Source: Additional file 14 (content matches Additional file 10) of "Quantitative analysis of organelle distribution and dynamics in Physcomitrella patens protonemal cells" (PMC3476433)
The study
The authors use fluorescent markers and confocal microscopy to map and track chloroplasts, peroxisomes, Golgi dictyosomes and mitochondria in living protonemal cells of the moss Physcomitrella patens, which grow by tip growth.

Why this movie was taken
It is part of the organelle motility analysis at the tip of caulonemal cells, one of the two protonemal cell types. No drug or other treatment is described. The cell is from a stable line expressing mEGFP-Cox (green), mEGFP fused to a mitochondrial targeting sequence; the paper notes that this line has a high background signal. Single panel. Each frame is a maximal projection of 17 confocal slices 1 µm apart, taken every 5 s for 5 min (printed clock 0 to 300 s). Scale bar 5 µm.

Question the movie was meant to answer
How, if at all, do mitochondria move near the tip of a caulonemal cell over 5 min?

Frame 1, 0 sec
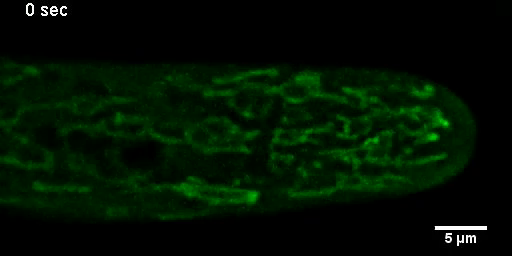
This is the tip cell of a caulonemal filament, which lengthens by fusing secretory vesicles with the wall and membrane at its dome. Actin and microtubules, both unlabelled here, direct that delivery. Mitochondria supply ATP for secretion, ion pumping and wall synthesis. Flowering plants usually move them quickly along actin with myosin motors, whereas moss protonemata lack vigorous cytoplasmic streaming, so how far and by what route mitochondria travel here is the open question. mEGFP-Cox, imported by its targeting sequence, marks them, and no drug perturbs the cell.

At the start the mitochondria are mostly elongated, wavy threads several micrometres long, with a few short, dot-like ones. Many lie roughly along the growth axis, as expected if cytoskeletal tracks align them. They are most crowded behind the dome and stop about 2–3 µm short of its edge, leaving an apical cap with only diffuse signal, probably where vesicles exclude larger organelles. Further back, threads are sparser and some curve around dark, rounded spaces, probably unlabelled chloroplasts or vacuoles. The haze between threads fits this line's high background. Because depth is projected, apparent branches may be separate mitochondria crossing, and one frame cannot show motion.

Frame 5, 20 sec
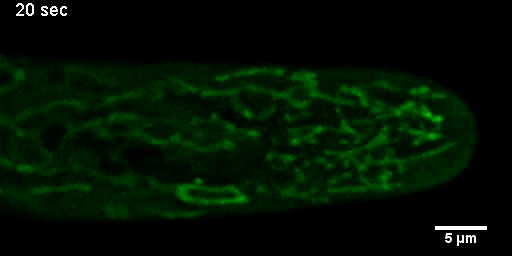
Over 20 s the mitochondria bend, slide and rearrange locally, with no sign of cell-wide streaming. Several on the flanks and behind the dome keep their positions and remain recognisable. Near the dome, one long thread swings and extends its leading end about 0.8 µm tipward within the first 5 s (about 0.17 µm/s), then holds roughly 2 µm from the edge, so the apical cap is not a strict barrier. On the flank further back, a thick looped mitochondrion or cluster opens into a clear ring while its tipward end draws back about 1 µm more gradually, at around 0.06 µm/s. These opposite shifts, one sudden and one slow, argue against bulk flow and suggest mitochondria are handled individually, probably by intermittent pulling along cytoskeletal tracks plus tethering.

The subapical crowd changes most: parts of its threads give way to shorter pieces and dots. Fission could do this, but so could reorientation, or movement while a stack is collected. The dome has advanced only about 0.1 µm, so growth does not explain these displacements.

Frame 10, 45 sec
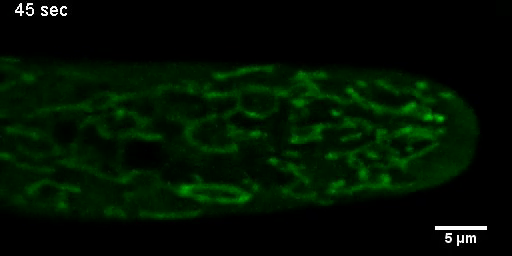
Mitochondria keep shuffling individually, and some displacements reverse. The long thread that had reached toward the dome withdraws about 1.5 µm over 25 s (roughly 0.06 µm/s), while the flank loop's tipward end recovers about 0.5 µm and the loop flattens. Back-and-forth motion fits intermittent pulling against tethers better than sustained transport, though the motor and track cannot be identified here. The cap again holds only diffuse signal. The dome may have advanced a few tenths of a micrometre, near the limit of measurement, which cannot explain rearward movement.

Behind the dome, a short thread lengthens or shifts until it appears continuous with a more apical one by 30 s; by 40 s the apical end looks separate. Contact followed by fusion and fission would do this, but so would overlap in projection. Further back, a thread rounds into a near-complete ring at 35 s, then opens into a C, probably wrapping an unlabelled organelle, such as a chloroplast.

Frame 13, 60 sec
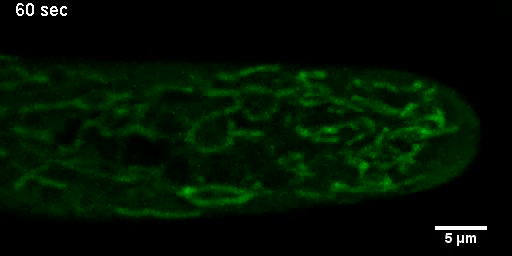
Mitochondria near the dome still move independently of their neighbours. One thread holds still until 50 s, then pushes just over 1 µm tipward by 60 s, at roughly 0.12 µm/s, and again ends about 2 µm from the edge. Beside it, the thread that reached forward at 45 s curls inward by 55 s and then no longer extends as far. This pause-then-burst behaviour supports brief pulls on individual organelles. The dome barely moves, so growth does not carry them.

Further back, the C-shaped mitochondrion closes into a ring about 4 µm across by 55 s and stays closed, with a short tail tipward. It probably wraps an unlabelled organelle, perhaps a chloroplast. On the flank, a short piece and a longer thread become continuous by 55 s and remain so at 60 s. Fusion is possible, but matrix exchange was not tested and end-to-end overlap would look alike. The looped flank mitochondrion hardly shifts, consistent with tethering.

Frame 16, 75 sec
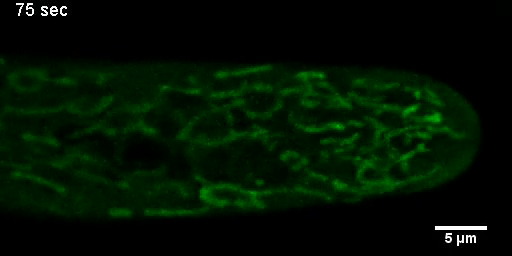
Mitochondria keep moving one at a time, and one that had looked anchored now travels. The looped flank mitochondrion's rear end advances about 2 µm tipward in 15 s (roughly 0.14 µm/s), while its tipward end lags, so the loop shortens. Its tethering, if present, is therefore temporary. From 70 s a thin extension leads from its tipward end and by 75 s looks continuous with a thread ahead, through contact, fusion or overlap.

Near the dome, a thread advances about 1 µm by 65 s, to slightly over 1 µm from the edge, then largely stalls and bends. Mitochondria can thus enter the cap, while the dome itself barely moves.

Further back along the flank, a long thread separates by 75 s into a short and a longer piece about 1 µm apart. Fission is plausible, but two abutting mitochondria parting would look similar. The large ring loses most of its tipward side by 65 s, its remaining arc running into its tail, so it is probably a flexible, curved thread rather than a fixed ring.

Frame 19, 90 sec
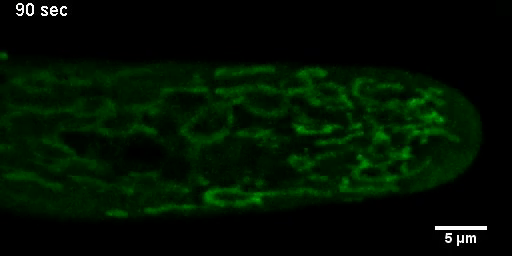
Mitochondria now change shape more than they travel. The large C reverses course: a strand spans its open tipward side by 80 s, and by 85 s it is again a closed ring 4–5 µm across, while its former tail lies ahead as a separate thread. Repeated opening and closing around the same dark space supports a flexible mitochondrion, or several, draped over an unlabelled organelle, though overlap in projection could close the outline.

The looped flank mitochondrion advances only about 0.4 µm, so its burst has ended. Its link to the thread ahead persists, making chance contact less likely but not proving fusion. Behind it, the separated pieces stay apart as the gap widens slightly.

Near the dome, one oblique thread keeps its length until 80 s, then bunches into a compact body by 90 s, while a flank thread bends into a hook. Retraction, uneven pulling or tilting in depth could each do this. The most apical thread withdraws about 0.5 µm, and the dome hardly advances.

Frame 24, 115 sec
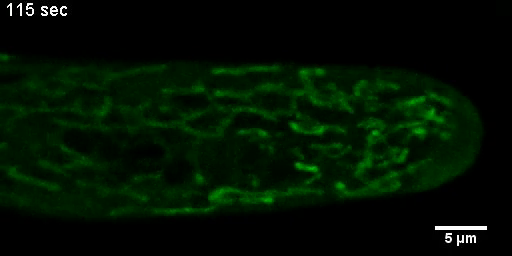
Mitochondria again rearrange without net transport, and several rings flatten. The large ring narrows from about 4 µm to 2 µm across by 115 s, and its sides align with neighbouring threads to form a wavy, net-like chain. This favours flexible threads over a rigid wrap: either they are drawn taut along the growth axis or the unlabelled organelle inside has shifted. A subapical ring about 2 µm wide holds until 100 s, then becomes a compact, brighter rod, by collapse or by tilting in depth.

On the flank, the two pieces that had parted extend toward each other and look continuous by 115 s, reaching the looped mitochondrion, which is also flattening. This reversal weakens the case for an earlier fission, because repeated touching and parting would suffice, although fission followed by fusion remains possible.

Behind the dome, a long thread shortens by about 2 µm after 95 s, while the most apical one curls and withdraws up to 1 µm. The dome barely moves.

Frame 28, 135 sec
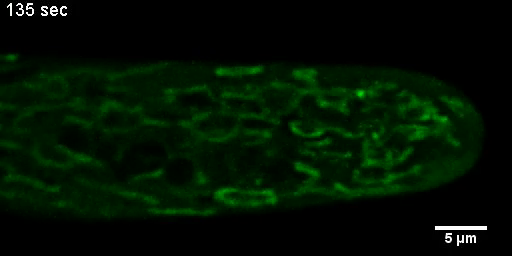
Mitochondria continue to be pulled and released individually, and contacts that looked stable come apart. The looped flank mitochondrion reopens by 135 s into a closed, elongated ring about 6 µm long, and its links to the threads ahead and behind are lost. Those links were therefore probably contact or overlap, though brief fusion followed by fission remains possible. The thread behind also loses roughly 3–4 µm of its rear length by 125 s, as if its two pieces had parted again.

Behind the dome, a hooked thread becomes a compact dot by 125 s while a dot on the opposite flank lengthens into a rod. Such opposite changes fit threads tilting in depth as well as rounding or stretching, so dots here need not be fission products. A C-shaped mitochondrion's tipward end extends nearly 2 µm between 120 and 125 s, or meets a neighbour.

Near the dome, one thread advances about 1 µm, back to about 1 µm from the edge. The dome advances only about 0.1 µm over the same 20 s, so growth cannot carry it.

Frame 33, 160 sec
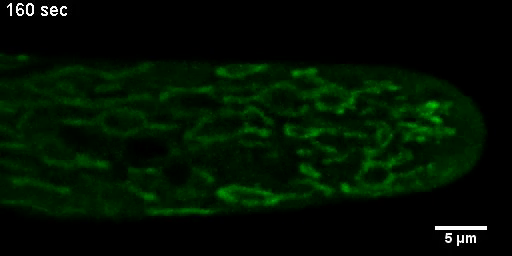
Mitochondria mostly change shape in place, and several threads or rods become rings. On the flank opposite the looped mitochondrion, a straight rod about 5 µm long opens into a narrow loop by 160 s, so some rods are probably flattened or edge-on loops. Behind the dome, neighbouring threads close around a dark space by 145 s, forming a ring about 3 µm wide that persists. The C-shaped mitochondrion folds into a narrow loop, and further back arcs meet in a ring about 4 µm across. Rings in so many places favour flexible mitochondria bending around unlabelled organelles, though overlap in projection could complete some outlines.

The flank loop stays put, but a thin tail extends roughly 3 µm tipward from it after 145 s, so the lost link can return. A bright subapical dot stretches into an oblique rod, again fitting tilt or stretching rather than a fission fragment.

Near the dome, mitochondria gather into a tighter cluster and their leading edge withdraws about 1 µm, re-widening the cap. The dome scarcely advances.

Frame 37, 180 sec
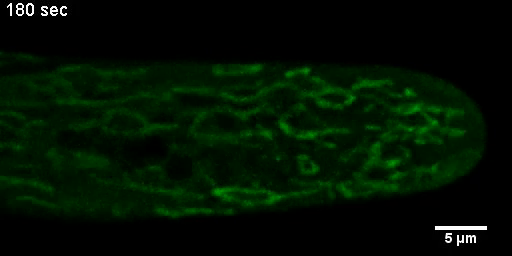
Mitochondria keep being repositioned one by one, and the cluster behind the dome loosens. A bright dot at its leading edge holds until 165 s, then stretches by 170 s into a short rod whose tip lies about 0.8 µm further tipward (roughly 0.16 µm/s), less than 2 µm from the edge, before slipping back slightly. Its rear hardly moves, so a brief pull on one end or a tilt in depth would fit better than transport of the whole organelle. The dome advances only about 0.1 µm.

On the flank opposite the looped mitochondrion, a thread's bright tip separates as a dot by 165 s. The dot drifts about 1 µm tipward and remains apart while the rest re-forms a rod about 4 µm long. Fission is plausible here, but parting neighbours would look alike.

Rings form and open within seconds. A short oblique rod curls into a ring under 2 µm wide by 175 s, with a centre too small for a chloroplast, so it may simply be bending on itself. The ring near 3 µm wide opens by 180 s. Further back, the narrow loop opposite the looped mitochondrion flattens towards a rod again, supporting an edge-on view or collapse. The looped mitochondrion itself barely travels.

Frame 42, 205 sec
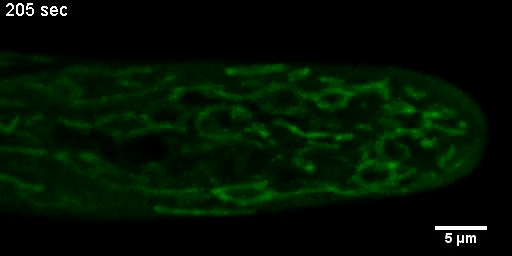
Mitochondria on both flanks now slide and stretch tipward, while some neighbours hold still. Opposite the looped mitochondrion, the wall-side rod that had earlier opened into a narrow loop advances its leading end over 2 µm in 25 s (about 0.09 µm/s) and its rear only about 1.2 µm, so it lengthens to about 6 µm. A shorter piece lying ahead of it along the wall hardly moves, and the gap between them nearly closes. Near the looped mitochondrion, a thread along the wall extends about 1.5–2 µm tipward from a nearly fixed rear. Pulling at the leading end would explain both, though outer-membrane contact or added overlap could lengthen the outline. The dome advances only about 0.1 µm.

Curved forms keep turning over: the small ring opens by 185 s and breaks into short pieces by 190 s, the C-shaped mitochondrion becomes a wavy thread, and a ring nearly 4 µm wide closes subapically by 190 s and persists. The looped mitochondrion stays put, its tail again joining threads ahead. A curved mitochondrion also becomes distinct beside the dome by 195 s, where signal was mostly diffuse, probably entering the cap or turning in depth.

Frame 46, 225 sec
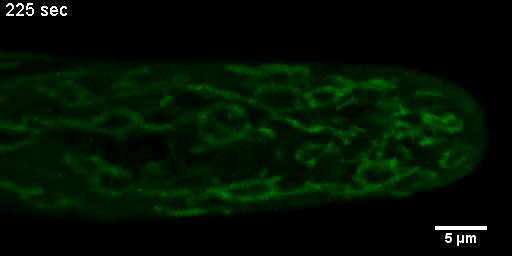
Mitochondria on the two flanks now behave in opposite ways. Near the looped mitochondrion, the wall-hugging thread withdraws its leading end from an almost fixed rear, shrinking from nearly 10 µm to about 7.5 µm by 220 s and leaving a small separate dot by 225 s. Its earlier stretch was therefore temporary, as if pulling had been released, though loss of overlap or pinching off would look similar. Opposite, the advancing rod and the short piece ahead of it look continuous by 225 s. Fusion is possible, but end-to-end contact or overlap would look the same.

In the cell's middle, the oblique thread's forward part becomes broken and wavy by 220 s, while a thread behind it extends or swings into line, so the two form one path over 13 µm long by 225 s. A shared track could align them; fusion is not shown.

Further back, a C closes into a ring about 5 µm across. Near the dome, short pieces become a loop by 225 s, but its leading edge stays a little over 2 µm from a dome that has advanced less than 0.1 µm.

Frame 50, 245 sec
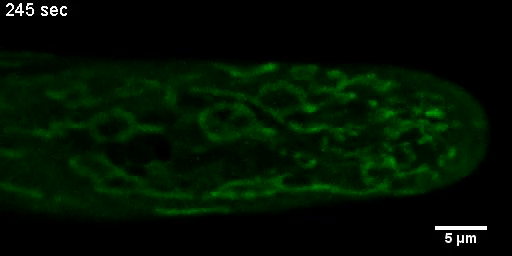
Mitochondria near the dome now shorten and separate while those further back hold rounder, steadier curves. The loop closest to the dome breaks up from 230 s. One small fragment stands alone about 1.7 µm from the edge at 235 s and is lost from view there by 245 s, by which time the rest has become short pieces and a compact body whose leading edge lies about 1 µm further back. A dot under 1 µm wide stands alone behind it from 240 s. Fission is plausible, but bending and tilting in depth would look similar.

Opposite the looped mitochondrion, the rod and the short piece ahead of it part again by 235 s, so their brief continuity was probably end-to-end contact or overlap. The wall-hugging thread behaves oppositely: by 240 s it reaches the position of its separate dot, having stretched or rejoined it.

Further back, a narrow lens rounds into a ring about 4 µm across with a tail at each end, and the ring near 5 µm persists. Unlabelled organelles probably hold these shapes open. The looped mitochondrion flattens in place, and the dome barely moves.

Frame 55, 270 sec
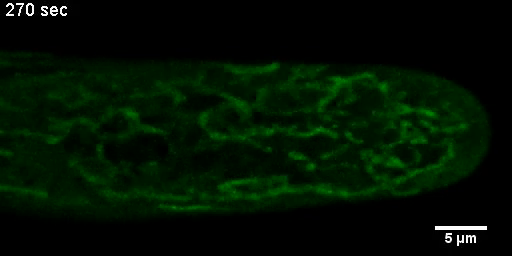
Mitochondria near the dome reverse their earlier retreat and spread forward again, while the rings further back open. A central thread's leading end advances about 1.2 µm from 250 to 265 s (roughly 0.08 µm/s), then pauses about 2 µm from the dome. The dome itself moves less than 0.2 µm over the whole 25 s, so the thread is pulled or extended rather than carried by growth. On the shoulder nearest the looped mitochondrion, a short piece elongates and meets a thread behind it, making one curved path about 8 µm long by 265 s. Fusion is possible, but earlier contacts like this came apart.

In the cell's middle, the ring near 5 µm keeps its outline until 260 s, opens tipward, and its remaining arc runs into a wavy thread by 270 s. The tailed ring further back also becomes an arch by 270 s. Any organelle inside these curves therefore shapes them only temporarily. The looped mitochondrion reopens into a narrow loop without travelling, consistent with flexing or tilting.

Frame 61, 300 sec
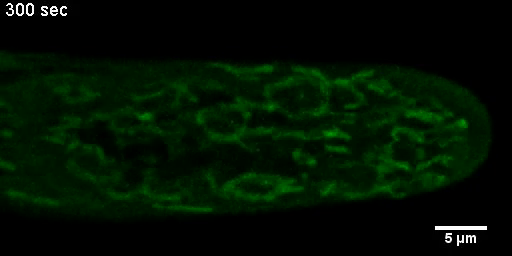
Mitochondria finish as they began, reshaping and shifting individually. In the middle of the cell, the ring that had opened closes again by 295 s, about 4.5 µm across. Opposite the looped mitochondrion, arcs join from 285 s into a ring up to 6 µm wide, and the looped mitochondrion itself rounds into a lens. Closure in three places fits threads bending around unlabelled organelles, although overlap in depth could still complete the outlines.

Near the dome, the central thread resumes its advance. Its leading part, by 280 s a separate-looking oblique piece, gains another 1 µm and reaches about 1 µm from the edge, making about 2.3 µm in the 30 s since 250 s. Its end then withdraws about 1.4 µm by 295 s, faster than it came. The curved 8 µm path on the shoulder breaks into pieces, so contact or overlap explains it better than lasting fusion. A 2 µm rod becomes distinct beside a long mid-cell thread, by tilting, gathering or arriving.

Over five minutes the dome advances about 1.5 µm (about 0.3 µm/min), so the cell is slowly growing. Its mitochondria show brief, reversible advances of about 1–2 µm rather than streaming or sustained traffic to the tip, probably keeping them close behind the growth zone.

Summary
Mitochondria in this tip cell reshape and shift individually in brief, reversible steps, with no cell-wide streaming. Most are wavy threads lying roughly along the growth axis. Leading ends typically advance 1–2 µm, then stall or withdraw (about 0.17 µm/s at 0–5 s, 0.12 µm/s at 50–60 s, 0.08 µm/s at 250–265 s). Rings and loops open and close throughout. Joined outlines often part within tens of seconds, so most probably reflect contact or overlap; fission and fusion remain unproven.

The dome advances steadily by about 1.5 µm over 300 s (about 0.3 µm/min), too little to see between neighbouring frames. The foremost mitochondria also end farther forward, usually 1–3 µm behind it. The looped flank mitochondrion, if it is one object throughout, shifts about 4 µm tipward, mostly between 60 and 135 s, while a thread along the wall beside it ends near its starting place. Intermittent cytoskeletal pulling plus temporary tethering would explain this; neither is labelled here. Some of the smaller movements may need no motor: in Arabidopsis leaf cells, directional movement of mitochondria depends on actin but their short-range wiggling does not (PMC7935954).

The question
Mitochondria do move near the tip, but mostly by short, independent, often reversing displacements and shape changes. Their population also keeps pace with the slowly advancing dome (compare 0 and 300 s). Bursts appear at 0–5, 50–65 and 60–75 s; reversals at 20–45 and 280–295 s. One central thread advances about 2.3 µm with a pause between 250 and 280 s before it, too, withdraws. The looped flank mitochondrion shows net travel (0, 75, 135 and 300 s). The movie answers clearly that they move and do not stream, but only partly how. Projection hides depth, 5 s sampling makes identities uncertain where threads crowd, and no track or motor is labelled. It is also one untreated cell.

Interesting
1. Foremost mitochondria remain about 2 µm behind the dome as it advances, occasionally entering the cap to about 1 µm from the edge (65 and 280 s). A vesicle-rich zone may limit entry while pulling keeps mitochondria near growth. Caulonemal tips are known to have a clear zone and an apical actin network (PMC2684639). I am fairly sure of the spacing, but not the cause. Co-image vesicles, actin and microtubules, then depolymerise each filament system separately.

2. A ring or arc in the cell's middle recurs at nearly the same site (0, 135, 225 and 300 s). Mitochondria may bend around a lasting organelle, perhaps a chloroplast, allowing metabolite exchange, or may simply be confined. Chloroplasts in this study's own caulonemal movie are about 2–4 µm across, so one would fit inside rings of 4–5 µm. Recurrence is moderately sure; the partner is a guess. Chlorophyll autofluorescence in faster three-dimensional stacks would test it.

3. The looped mitochondrion moves tipward while the nearby wall-hugging thread shows little net movement, suggesting different tethering or tracks. I am moderately sure, since the loop changes shape. Photoactivating single mitochondria with actin or microtubules labelled would confirm identity and route, and show whether joined threads share matrix.

